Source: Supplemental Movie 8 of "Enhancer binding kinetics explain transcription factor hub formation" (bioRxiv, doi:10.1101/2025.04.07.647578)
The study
The authors use lattice light-sheet microscopy of living Drosophila blastoderm embryos to follow local accumulations ("hubs") of the transcription factor Dorsal near reporter genes that are being transcribed.

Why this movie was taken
Dorsal forms a nuclear concentration gradient, so one reporter can be viewed at different Dorsal levels. Gray is Dorsal-mNeonGreen, tagged at its own gene. The reporter is a sog enhancer transgene with 24 MS2 repeats; its transcription site is located with MCP-mCherry, whose signal is not displayed, and is marked by a ring. Left, sog lateral (pink ring): near the dorsal-lateral transition, where nuclear Dorsal is relatively low. Right, sog medial (dark red ring): a more ventral position within the sog domain, where nuclear Dorsal is higher. Both are example 3D renderings in nuclear cycle 14, with equivalent contrast limits according to the caption. Volumes are about 9.6 s apart. Each panel has its own clock in minutes, running to about 34 min. Scale bars 2 µm.

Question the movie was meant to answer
How does Dorsal signal at and around the marked site behave over time at each position, and does it differ between the two?

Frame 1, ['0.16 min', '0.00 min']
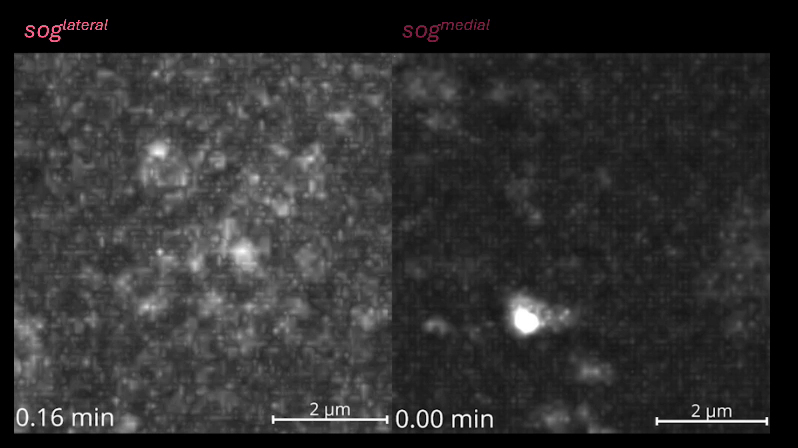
Dorsal, the NF-κB-family activator that patterns the fly's dorsal-ventral axis, enters nuclei where Toll signalling releases it from Cactus, so nuclear levels are highest ventrally and fall toward the lateral side. At its target enhancers it binds DNA together with partners such as Zelda, and it can accumulate locally in hubs. The sog enhancer responds even to low Dorsal. Here it drives an MS2 reporter, whose nascent RNA recruits MCP, so a ring will show where the reporter was detected. In the authors' own sog tracking example the ring is also drawn when no MCP spot is visible, so a ring reports position more safely than moment-to-moment activity. The comparison asks whether Dorsal gathers at this enhancer more strongly or persistently when the nucleus holds more of it.

Neither panel has a ring yet, so no Dorsal cluster can be assigned to sog. The lateral nucleus already holds Dorsal in grainy, diffuse, submicron enrichments and is slightly brighter than its surroundings. The medial view is mostly Dorsal-poor cytoplasm, with at most a faint nucleus at its margin, so its darkness does not contradict the gradient. Its one intense, saturated body lies in that cytoplasm; it could be a Dorsal aggregate or an autofluorescent particle, and should not be read as a sog hub.

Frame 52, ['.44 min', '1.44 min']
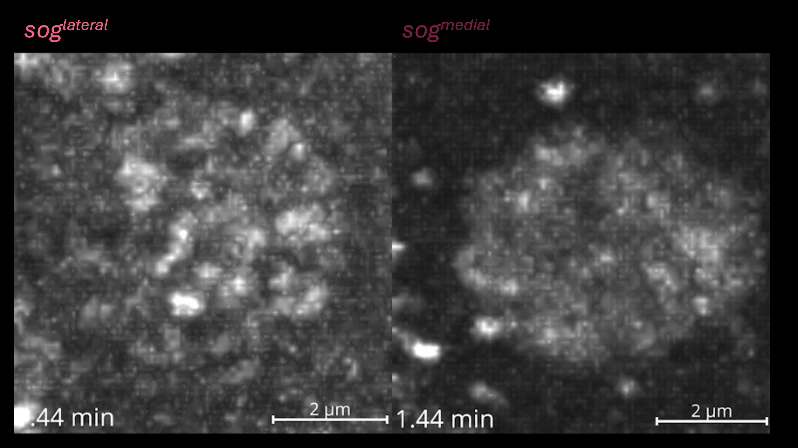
Dorsal is loading into a newly forming nucleus in the medial view, as expected at the start of cycle 14. A faint patch beside dark cytoplasm, partly moving in from the side, becomes a distinct nucleus within about half a minute. From 0.48 to 1.44 min its signal over cytoplasm rises nearly threefold and its outline grows from about 9 to 15 µm², reaching roughly 5 by 4 µm. Importin-driven entry of Cactus-free Dorsal probably accounts for the filling, while chromatin decondenses and the nucleus swells. As it fills, Dorsal becomes patchy, perhaps through DNA binding or exclusion from dense chromatin. The intense bodies lie mostly outside the nucleus and relocate between volumes, so they are not nuclear hubs.

The lateral nucleus also becomes more clustered, and its Dorsal rises further above its surroundings. Its edge stays poorly defined against relatively bright cytoplasm, consistent with more Dorsal still held there by Cactus. At this point it is no dimmer than the medial nucleus, perhaps because it is further from mitosis. Its brightest clusters change between volumes, suggesting short lifetimes or movement. Neither panel has a ring, so Dorsal is clustering before any sog reporter activity is marked.

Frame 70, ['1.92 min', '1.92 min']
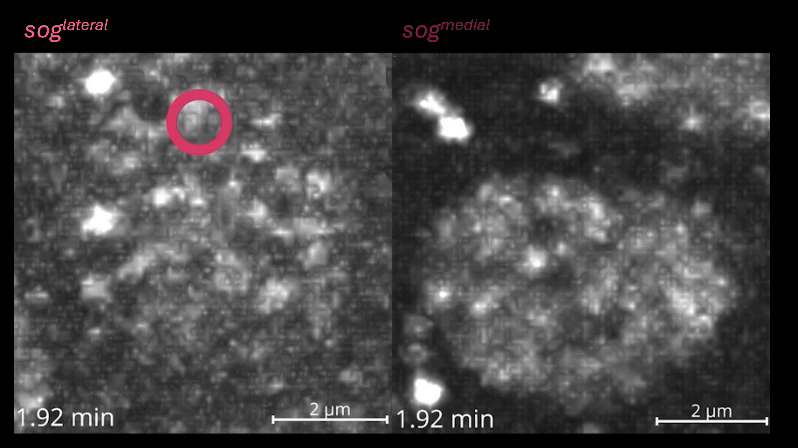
The sog reporter is now marked in the lateral nucleus: a ring appears at 1.76 min and is still there at 1.92 min. If the ring reports first detection, polymerase has already made enough MS2 RNA to be seen, and the promoter fired somewhat earlier. Dorsal is only modestly enriched at this site, about 25–35% above the surrounding nucleus. At 1.76 min a brighter patch lies against one side of the ring, and one volume later a diffuse enrichment remains inside, weaker than several unmarked clusters. Such a loose association would fit rapid Dorsal exchange, but two volumes cannot establish a hub, and in a 3D rendering the patch may lie above or below the gene.

The medial nucleus keeps loading Dorsal, and its clusters and Dorsal-poor gaps sharpen against dark cytoplasm, yet it has no ring. Its overall Dorsal has by now only caught up with the lateral nucleus, so the earlier lateral ring cannot yet be set against a higher medial level. A lateral nucleus further from mitosis, or random variation in onset between alleles, could explain the order.

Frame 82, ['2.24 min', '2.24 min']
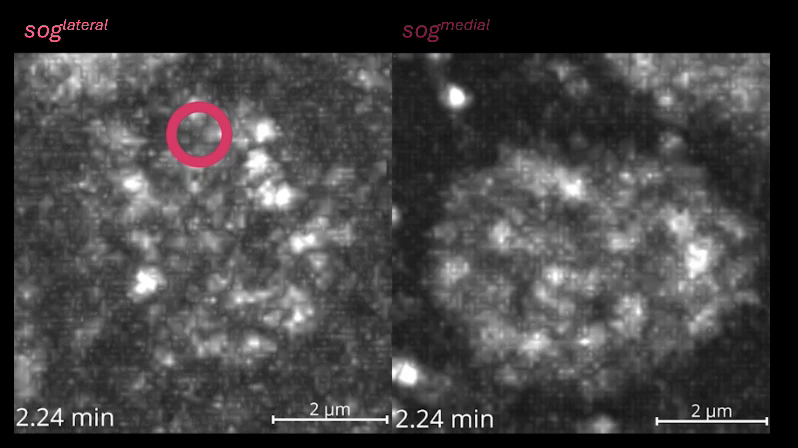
Dorsal gathers at the marked lateral sog reporter and is largely gone again within about ten seconds. At 2.08 min a compact, bright cluster sits inside the ring, as bright as the strongest unmarked clusters. By 2.24 min only weak patches remain there, while bright clusters lie about a micron away in the same nucleus. The ring stays on the site, but it could be carried across a dip, so it does not by itself show that RNA is still being made. Continued RNA signal would be expected even if Dorsal drives initiation, because polymerases already on the gene keep carrying RNA while they elongate. This supports the earlier suggestion of a brief association, probably through rapid binding and unbinding, though a cluster drifting past the gene or shifting in depth would look similar.

The medial nucleus still has no ring. Its clusters also rearrange from one volume to the next, so clustering is dynamic at the more ventral position too, but none of it can be assigned to sog. An intense streak at the nuclear edge at 2.08 min is gone one volume later and may be a cytoplasmic body.

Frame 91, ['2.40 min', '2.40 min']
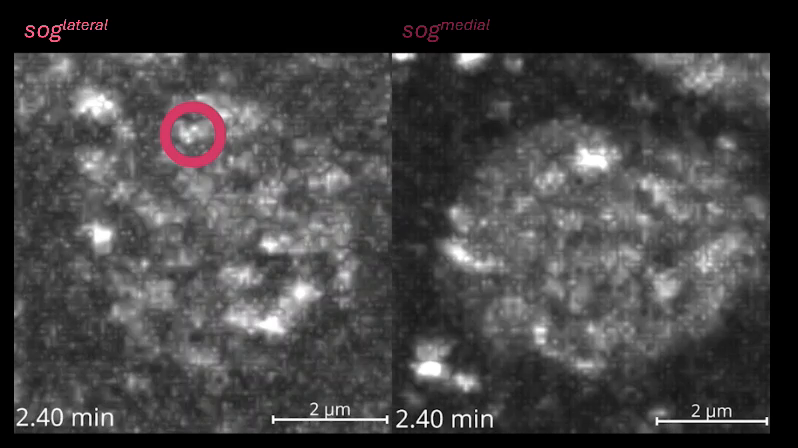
Dorsal partly returns to the active lateral sog reporter. A small group of puncta now sits inside the ring, where one volume earlier there was only weak signal. It is dimmer than the cluster at 2.08 min and than the strongest unmarked clusters. Over the last three volumes local Dorsal has gone from strong to weak to moderate while the ring persisted, which fits repeated short-lived binding near the gene better than a stable hub, though depth changes could mimic it. The chain of bright clusters beside the gene has dispersed, and others are now prominent across the nucleus, so this turnover is not special to sog.

The medial nucleus, still without a ring, looks rounder and smoother-edged, with a more even Dorsal haze and weaker interior clusters. Continued swelling and chromatin decondensation could explain this, but one volume could also reflect a shift in depth. Its brightest accumulations, a compact one near the nuclear edge and a streak along the rim, cannot be assigned to sog; the streak may lie just outside the nucleus.

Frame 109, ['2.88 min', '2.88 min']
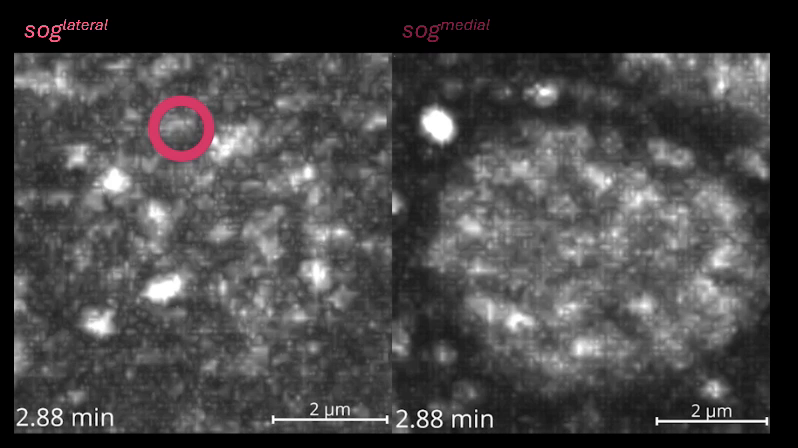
Dorsal builds up again at the marked lateral sog reporter, then is largely lost within one volume. The puncta seen at 2.40 min give way to a brighter patch toward one side of the ring at 2.56 min and a compact, intense cluster at 2.72 min, about 1.8 times the surrounding nucleus. By 2.88 min only a faint streak remains. This second strong accumulation, about 40 s after the one at 2.08 min, strengthens the case for repeated, short-lived association, and the gradual rise over three volumes suggests several molecules gathering before they disperse. The diffuse cluster now about 1 µm away could instead mean that the gene and an intact cluster separated. The ring stays in place through the loss, which tells us where the gene is rather than how much RNA it carries.

The medial nucleus, still without a ring, looks slightly brighter and more evenly filled, consistent with continued import; from about now its Dorsal exceeds that of the lateral nucleus. Its compact edge cluster and rim streak are gone by 2.56 min, so neither was stable there. The most intense bodies now lie in the Dorsal-poor cytoplasm; similar compact bodies in the lateral view may also be cytoplasmic.

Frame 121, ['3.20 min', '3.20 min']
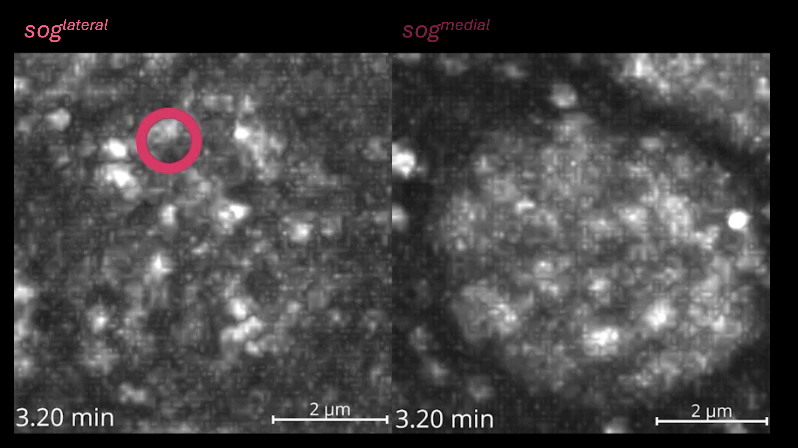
Dorsal returns to the active lateral sog reporter within one volume, then becomes more diffuse. A small, bright punctum sits inside the ring at 3.04 min, where only a faint streak was visible at 2.88 min. By 3.20 min it has given way to a broader, weaker patch toward one side of the ring. This third bright enrichment comes only about 20 s after the last, so the visits are not evenly spaced, as expected if Dorsal binds and leaves at random. Local signal does not fall to nothing this time, perhaps because some molecules remain bound. Brighter clusters lie about 1 µm from the gene, so movement of a cluster or the gene could also contribute; the marked site itself shifts by roughly 0.2 µm.

The medial nucleus still has no ring. Its interior clusters keep rearranging, while an intense compact body appears at the nuclear edge at 3.04 min and persists at 3.20 min. Its round shape and brightness suggest a cytoplasmic particle rather than a Dorsal hub.

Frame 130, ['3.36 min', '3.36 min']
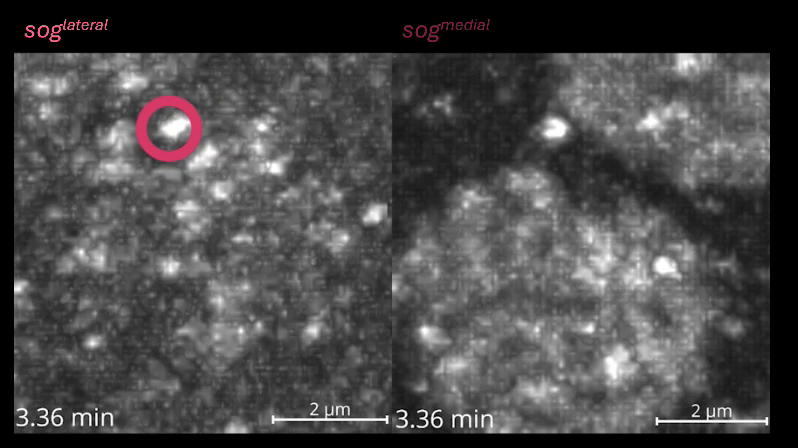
Dorsal gathers strongly again at the active lateral sog reporter. The weak, diffuse patch at 3.20 min is replaced one volume later by a compact cluster about half a micron long, among the brightest in the view. This is the fourth bright enrichment since the ring appeared, and it again follows a dimmer volume, which supports repeated association. With about 10 s between volumes, binding and loss could be even faster than the movie resolves. The bright clusters that flanked the gene have gone while another lies just beside the ring, so an existing cluster moving onto the gene remains possible alongside fresh accumulation.

The medial nucleus still has no ring. It and its neighbour shift together by roughly a micron, so this is tissue or viewing-field movement rather than nuclear migration. The intense body formerly at its edge now overlaps its interior, making my cytoplasmic assignment less certain, although it could lie above or below the nucleus.

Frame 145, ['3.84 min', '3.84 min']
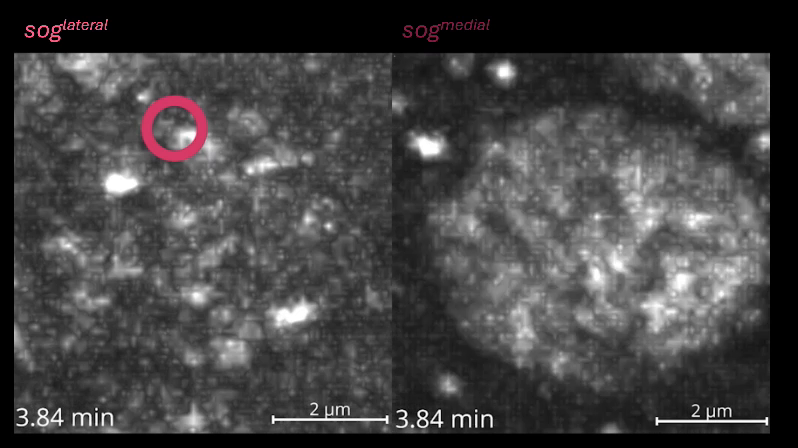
Dorsal at the active lateral sog reporter stays for a second volume this time, then thins out and partly returns. The compact cluster shrinks to a punctum at 3.52 min. By 3.68 min the marked site is nearly empty, while brighter patches lie just outside it. A modest punctum is back toward one side by 3.84 min. This stepwise loss suggests molecules leaving over roughly 20 s, although a cluster slipping off the gene fits too. The ring persists through the dip. Two much brighter bodies appear elsewhere by 3.84 min, so the strongest Dorsal accumulations are not at this reporter.

The medial nucleus still has no ring. The round intense body persists from 3.04 to 3.68 min, then is gone at 3.84 min as the nucleus shifts in view. It outlasts most of the interior clusters, and similar bodies dot the cytoplasm, so it is probably a particle above or below the nucleus. The remaining Dorsal forms finer, less intense patches.

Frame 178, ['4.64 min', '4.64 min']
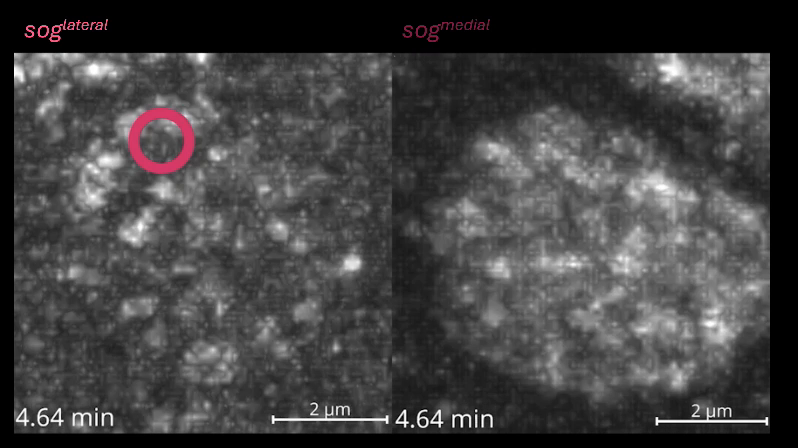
Dorsal stays at the marked lateral sog reporter for about three volumes, then leaves for the longest gap since the ring appeared. The off-centre patch at 3.84 min becomes a broad, bright accumulation at 4.00 min, then a compact cluster at the ring's edge at 4.16 min. Only a small punctum remains at 4.32 min, and the site is nearly empty at 4.48 and 4.64 min. The shifting position within the ring suggests either turnover among nearby molecules or a cluster moving relative to the gene. The ring is drawn through both low volumes. If RNA also persists there, polymerases already elongating could sustain it without local Dorsal, but the ring alone cannot show that. Dorsal still clusters beside the gene, so this is a local loss rather than nuclear depletion.

The medial nucleus still has no ring. It keeps its size while its Dorsal looks finer and more even at 4.16 min, then patchier by 4.64 min, with no patch clearly persisting.

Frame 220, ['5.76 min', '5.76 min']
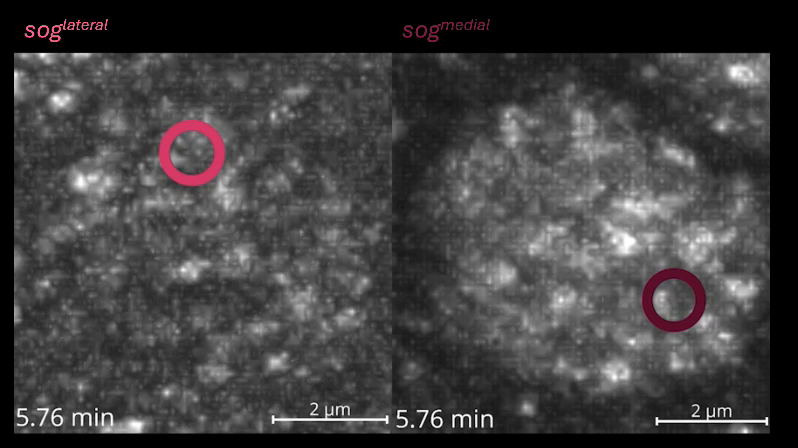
The sog reporter is now marked in the medial nucleus too, with a ring at 5.60 and 5.76 min, nearly 4 min later on the clock than in the lateral nucleus. This nucleus has held more Dorsal than the lateral one since about 2.7 min, so higher Dorsal has not sped up onset in this pair, although the two nuclei may differ in age. Dorsal at the new site is no higher than in the surrounding nucleus, with only a small off-centre patch. A bright cluster lay near this part of the nucleus at 5.12 min. Dorsal could have helped load polymerase before RNA became detectable, but the unmarked gene cannot be placed there, so this is a guess.

The marked lateral reporter stays low in Dorsal until 5.12 min, about 40 s in all, although clusters lie just outside its ring. A compact, bright cluster then fills the site at 5.28 min, beside another outside it. It becomes looser but stays well above the surroundings through 5.60 min, about three volumes, and is faint by 5.76 min. Dorsal thus returns even after a long gap, through fresh binding or a neighbouring cluster meeting the gene.

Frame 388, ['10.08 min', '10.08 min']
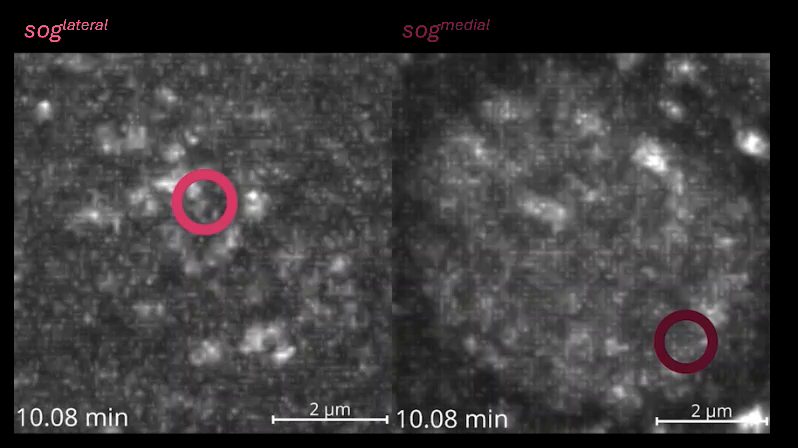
Dorsal keeps returning strongly to the marked lateral sog reporter and ends with its most sustained stay so far. It is enriched at 6.08–6.40, 7.20–7.36, 7.84 and 8.64 min, the last about 1.8 times the surrounding nucleus, and falls to the surrounding level for single volumes between (7.04, 7.52 min). From about 9.1 to 10.1 min the site outshines roughly 90% of comparable nuclear spots in every volume, with a cluster at the ring's edge at 9.12 min and a bright group filling it at 9.76 min. By 10.08 min only puncta remain, while brighter clusters flank it. A minute of fluctuating but unbroken enrichment fits repeated binding in a Dorsal-rich neighbourhood better than isolated ten-second visits. The gene also moves by several tenths of a micron between volumes.

The medial site starts at or below the level of its surroundings. From 8.96 to 9.44 min Dorsal gathers there modestly, about 1.2–1.4 times local, with small bright puncta inside the ring, then subsides. This is its first clear visit, weaker than the lateral ones. Its nucleus swells from about 21 to 24 µm² in outline and becomes finer-grained and dimmer. Swelling may dilute Dorsal or its clusters may disperse, though bleaching or a depth change could contribute.

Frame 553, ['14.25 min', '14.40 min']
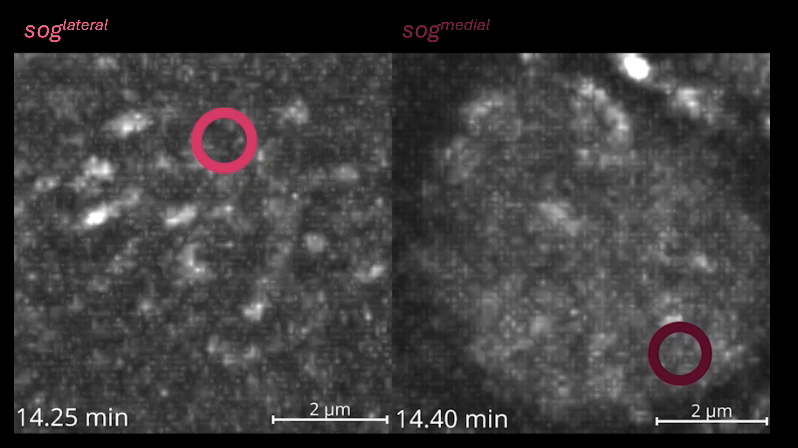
Dorsal leaves the marked lateral sog reporter, then returns for another strong spell. The site is near or below its surroundings from 10.56 to 11.04 min and again at 11.52 min. A cluster appears at 11.20 min, and at 11.84–12.00 min Dorsal fills the ring at 1.8–1.9 times the surrounding nucleus, matching the strongest early visits relative to a now dimmer nucleus. Enrichment continues at 12.32–12.48 min and, looser, for most volumes from 12.80 to 13.44 min, then little remains by 14.25 min. Capacity for strong clustering at this gene has therefore not declined by 12 min, and full losses within one or two volumes still interrupt it. The gene moves about 1 µm, ending away from the brightest, elongated clusters.

At the medial reporter Dorsal stays mostly at the surrounding level, with short, small enrichments at 10.72–10.88, 11.52 and 12.32 min. A bright patch inside the ring at 13.12 min, about 1.5 times local, is its strongest so far, and is gone one volume later. Another bright patch lies just outside, so a passing cluster is possible. The nucleus is fine-grained and sharply bounded again from 10.72 min, so the blurred edge at 10.08 min was probably a depth effect rather than Dorsal loss. By 14.40 min broader patches reappear, mainly near the nuclear rim, while the intense body beyond it is probably cytoplasmic.

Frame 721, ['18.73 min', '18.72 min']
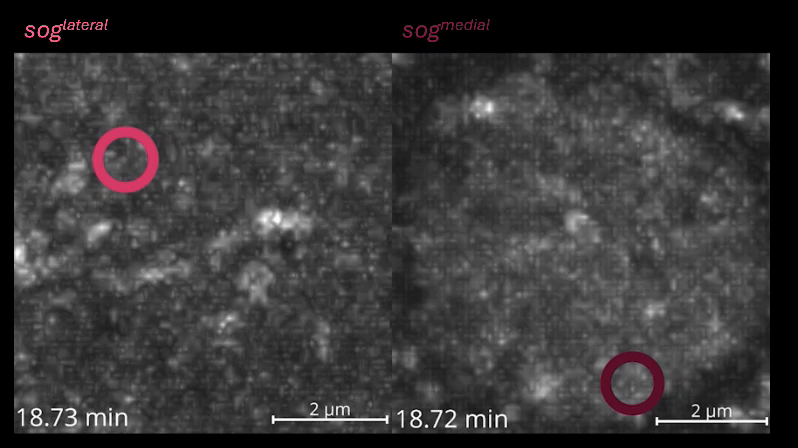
Dorsal makes a strong but very brief visit to the marked lateral sog reporter, after which enrichments become weaker and rarer. The site was near background at 14.25 min. At 15.05 min a bright off-centre cluster sits inside the ring, about 1.8 times the surrounding nucleus, and one volume later it is largely gone. A moderate patch follows at 15.85 min, smaller ones lie against the ring at about 16.3–16.5 and 16.8–17.0 min, and a modest rise appears at 18.09 min; otherwise the site is close to background through 18.73 min. Bright clusters persist elsewhere, so this decline is partly local. The ring keeps following a moving position, so the gene is probably still tracked, but whether RNA output falls with Dorsal cannot be read from it.

The medial reporter is also still marked, with Dorsal near the surrounding level apart from short, small visits. A bright punctum sits inside the ring at 16.32 min and a weaker rise at 17.76 min, each lasting one volume. A brighter patch recurs near the middle of this nucleus, about 3 µm from the gene, in many views. That could be a favoured binding region, but it is not sog. Both marked sites drift 1–2 µm, probably partly through nuclear or tissue movement.

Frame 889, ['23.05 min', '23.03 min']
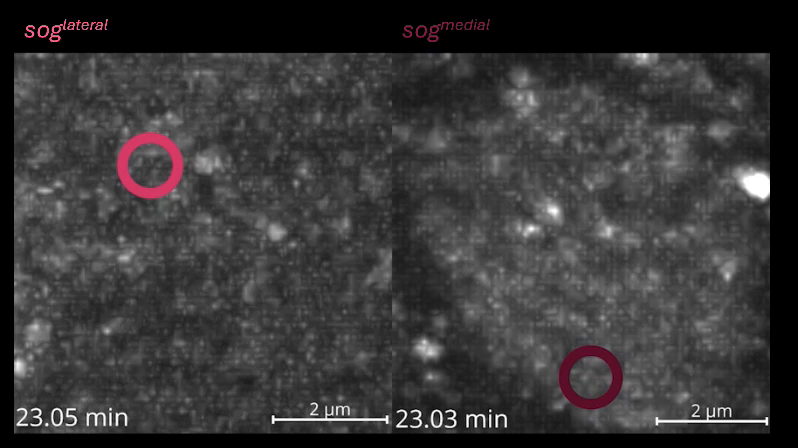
Dorsal returns strongly to the marked lateral sog reporter at about 20 min. The site is near background until 19.5 min; a bright patch then forms inside the ring at 19.85 min and fills it at 20.01 min, about 1.7 times the surrounding nucleus. It fades within two volumes, and a second bright group sits there at 20.49 min, lingering weakly at 20.64 min and gone at 20.80 min. Two visits half a minute apart, about five minutes after the previous strong one, show that the enhancer can still attract Dorsal this late, as earlier in the cycle. From 21.3 to 23.05 min only slight enrichments appear. The lateral nucleus as a whole has by then faded to the level of its surroundings, so falling nuclear Dorsal, bleaching or a change in depth could all make visits harder to see.

The medial reporter remains marked near the nuclear rim, with Dorsal close to the surrounding level and only small one-volume puncta (19.2, 20.0, 21.9 min). Bright puncta appear mid-nucleus at 23.03 min, but central patches were weak or elsewhere in several views, which weakens my suggestion of a favoured binding region. The intense body at the nuclear periphery may be cytoplasmic.

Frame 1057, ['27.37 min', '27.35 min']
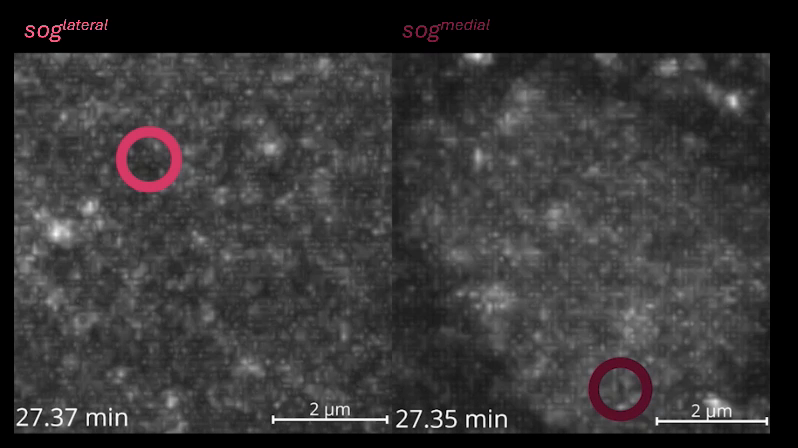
Tracking of the lateral sog reporter appears to be lost in this interval. Between 23.2 and 24.3 min the ring jumps by up to 0.8 µm from one volume to the next, and from about 24.5 min it stays within about 0.1 µm of one place, where before it followed the gene in steps of 0.2–0.3 µm. The likeliest reading is that MCP signal became too weak to locate and the ring was held, perhaps because the reporter switched off; MCP is not displayed, so that cannot be confirmed. Dorsal inside the ring is at chance level after this. A patch at its edge at 24.33 min and a small bright punctum inside at 25.13 min, with another just outside, each last one volume. Either could be a late visit, but a cluster passing a held ring would look the same.

The medial ring still moves with its nucleus near the rim, with no clear Dorsal enrichment. Dorsal does cluster mid-nucleus at 24.47 min, most brightly at 25.91 min, and more weakly at 26.71 min. This nucleus can thus still form bright clusters, probably at other loci, so the low signal at sog is local.

